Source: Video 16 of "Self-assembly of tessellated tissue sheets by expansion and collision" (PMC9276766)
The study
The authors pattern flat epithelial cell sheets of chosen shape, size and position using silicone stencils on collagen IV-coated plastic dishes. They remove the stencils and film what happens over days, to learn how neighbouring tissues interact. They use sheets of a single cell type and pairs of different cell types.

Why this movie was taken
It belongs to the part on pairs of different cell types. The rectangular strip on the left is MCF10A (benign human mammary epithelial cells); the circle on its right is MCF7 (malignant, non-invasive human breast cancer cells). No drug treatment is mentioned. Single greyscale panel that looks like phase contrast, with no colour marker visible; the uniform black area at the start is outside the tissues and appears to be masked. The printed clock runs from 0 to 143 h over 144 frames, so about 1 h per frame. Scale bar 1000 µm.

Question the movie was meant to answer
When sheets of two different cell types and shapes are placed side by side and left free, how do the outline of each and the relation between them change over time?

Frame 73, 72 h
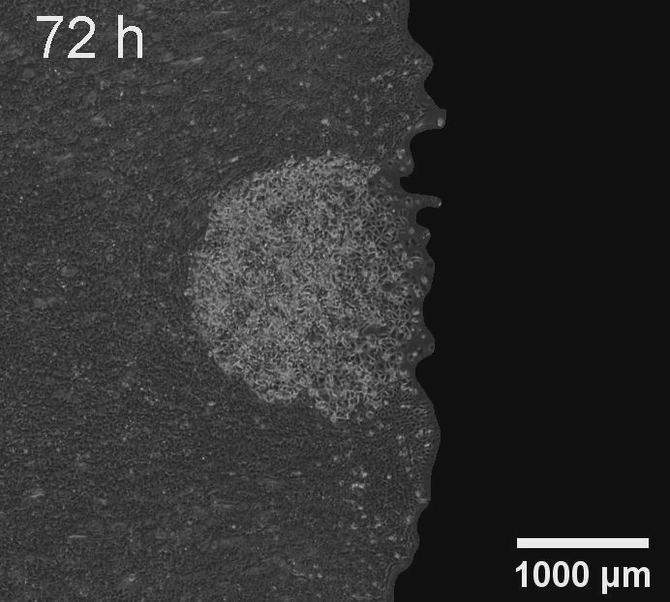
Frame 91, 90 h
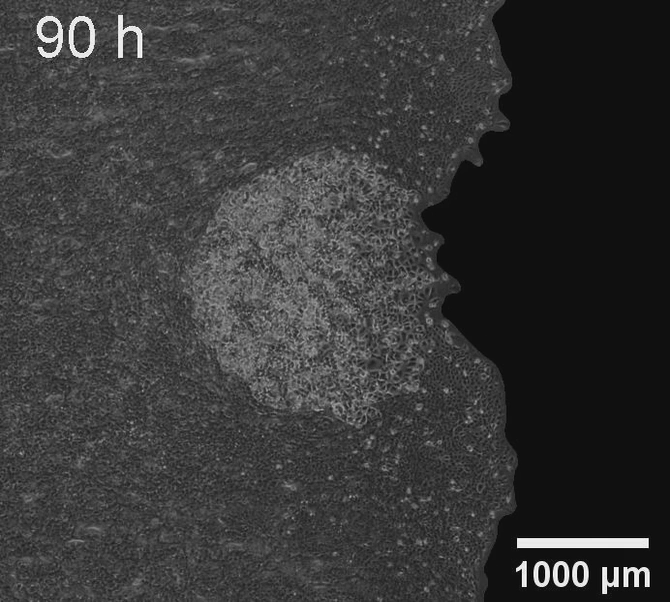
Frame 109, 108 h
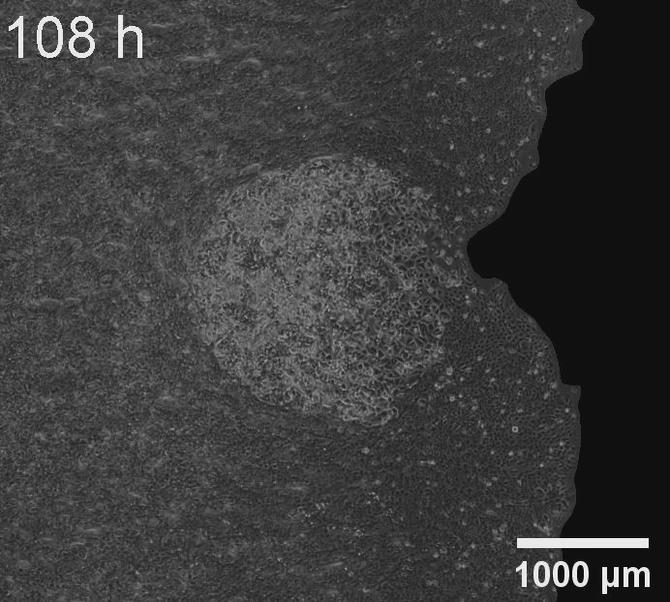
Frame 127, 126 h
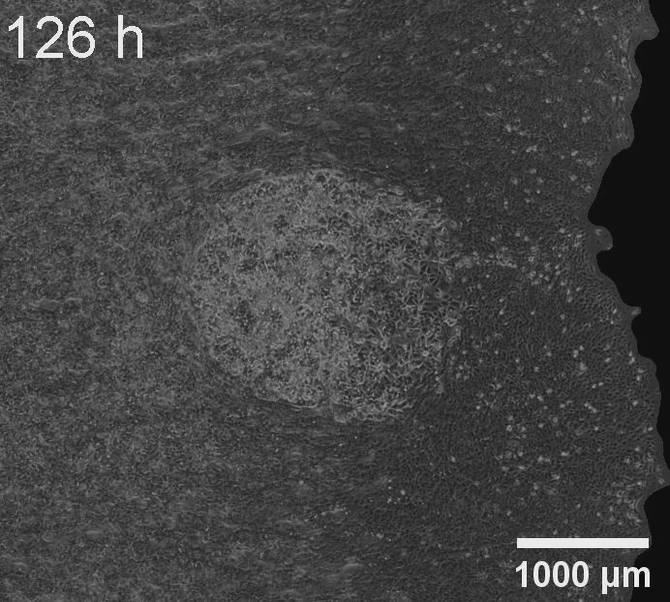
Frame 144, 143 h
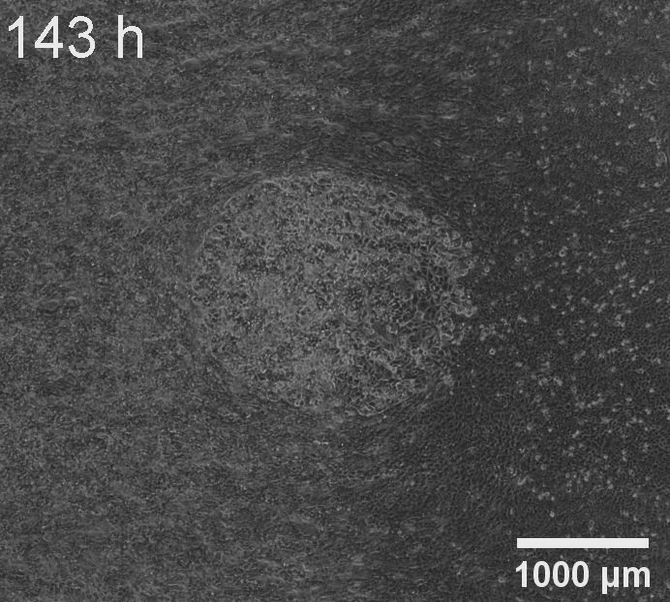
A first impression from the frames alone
A transient line of refractile cells points from the disc toward the closing cleft, then scatters. At 114-126 h a cluster at the disc front lengthens into a broken strand along the seam, then breaks into scattered cells by about 130 h. If these are MCF7, a non-invasive tumour line would have been pulled out of its island by the departing benign sheet, a passive route to dispersal. If they are MCF10A, the seam of two merging fronts would be a site of rounding, division or extrusion. Phase contrast alone does not tell which.

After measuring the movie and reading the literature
Bright cells line up on a closing seam
As a benign cell sheet closes around a disc of tumour cells, long-lived bright bodies gather on the seam ahead of the disc and are drawn out along it; one of seven could be followed reliably back to the disc's edge, so which cells they are stays open.

Three tests that the tumour reading needs are missing: cell identity along the strand (no colour in this movie), persistence of seam bodies in the MCF10A-only movie, and closure past an inert obstacle. The first and third cannot be run on these files; the second was not run before my calls ended.

What is seen: in one movie, from about frame 116, bright bodies form a broken line from the disc front to the closing cleft. Single-frame counts show about a twofold excess, gone against the best control band after frame 134. Averaging along the flow removes brief flashes, and the seam then exceeds every other band in 3 of 3 later frames and at 4 of 4 thresholds, though not at frame 118. All 7 tracked bodies, at most 6 distinct by the end, remain near the seam at frames 136 and 143. The line is stretched and diluted; 'scatters' is too strong.

How the line forms is partly shown. Tissue along the seam lengthens from 26 to 70 px, more than in control bands, and the two sides come together. Part of that narrowing is closure of empty space, and the flow fit is modest. Zipping of the arms and the disc rim describes this; pulling as a force was not measured.

Whose cells they are is open. Only 1 of 7 bodies (body 5) tracks to the disc's free rim with both window sizes throughout; body 8 does so only from frame 90 back; 4 of 7 agree to frame 70, at or near the free edge beside the disc. Of 6 off-seam bodies, 2 go into MCF10A and 1 reaches the rim corner, so the comparison is not clean. The authors' 120 h panel paints the root as MCF7 and the outer strand as MCF10A, with a method they describe as weak at edges.

The main rival is that merging MCF10A fronts brighten by themselves. The MCF10A-only seam peaks at about 1.4-1.6x for a few hours, not far below the comparable twofold here. Dead cells riding on the sheet also remain possible.

The paper's engulfment text does not mention the strand. Its MDCK 'escapes', an inner tissue squeezed between converging tissues down to single-cell width, are the nearest known result. What is left as new is one unlabelled example in a tumour-benign pair. Supplementary Fig. 9, cited for this experiment, was not viewed.

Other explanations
1. MCF10A rounding, division or extrusion where the arms merge, about 28%. For: SV13, with no MCF7, has a seam peak of about 1.4-1.6x under the strict criterion; the nearest comparable figure here is only about 2.2x; Fig 6j paints the outer strand green; bright bodies occur throughout the flanks. Against: SV13's peak is gone by frames 56-70, within several hours, while here excess lasts to frame 136; long-lived bodies outlast a normal mitotic round-up (established knowledge). Persistence in SV13 not measured.
2. Dead or extruded cells of either type riding on the sheet, about 13%. For: ring-like round bodies moving with the sheet. Against: the root clump has large bright outlines like the disc. No death marker.
3. Active MCF7 invasion, about 3%. No measurement here separates crawling from carriage; in the MDCK case the paper describes squeezing, not breaking through.
4. Noise or masking artefact, about 1%.

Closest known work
PMC9276766 (opened; the source), Fig 5 escapes, checks. Same: an inner tissue drawn into a thin stream between two converging sheets. Differs: three MDCK tissues, half of 14 experiments; here the two arms of one MCF10A strip close round a slower MCF7 disc, and the strand is short and broken. Left as new: only the presence of a bright seam strand in this heterotypic engulfment, in one movie.
PMC4831833 (opened): MCF7 and MDCK sheet edges expanding from stencils; no second tissue, no seam.
PMC11378474 and PMC7809201 (search openings only): extrusion under crowding; MCF10A with cancer cells in direct co-culture.
Eight searches gave no report of cells strung along an engulfment seam; the search covers titles and abstracts only.

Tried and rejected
Raw spot counts as proof: only about twofold and fading. First SV13 measure (min of green and blue) gave 1.6-1.9x, partly dye overlap; the stricter one gave 1.4-1.6x. Convergence as proof of tissue compression: dropped, the back-mapped band crosses the open cleft. My earlier statement that body 8 agrees at both window sizes: withdrawn, since a check shows disagreement between frames 98 and 70. My earlier reach of 0.8 mm for stripped tumour cells: withdrawn, as it rested on bodies of unknown origin.

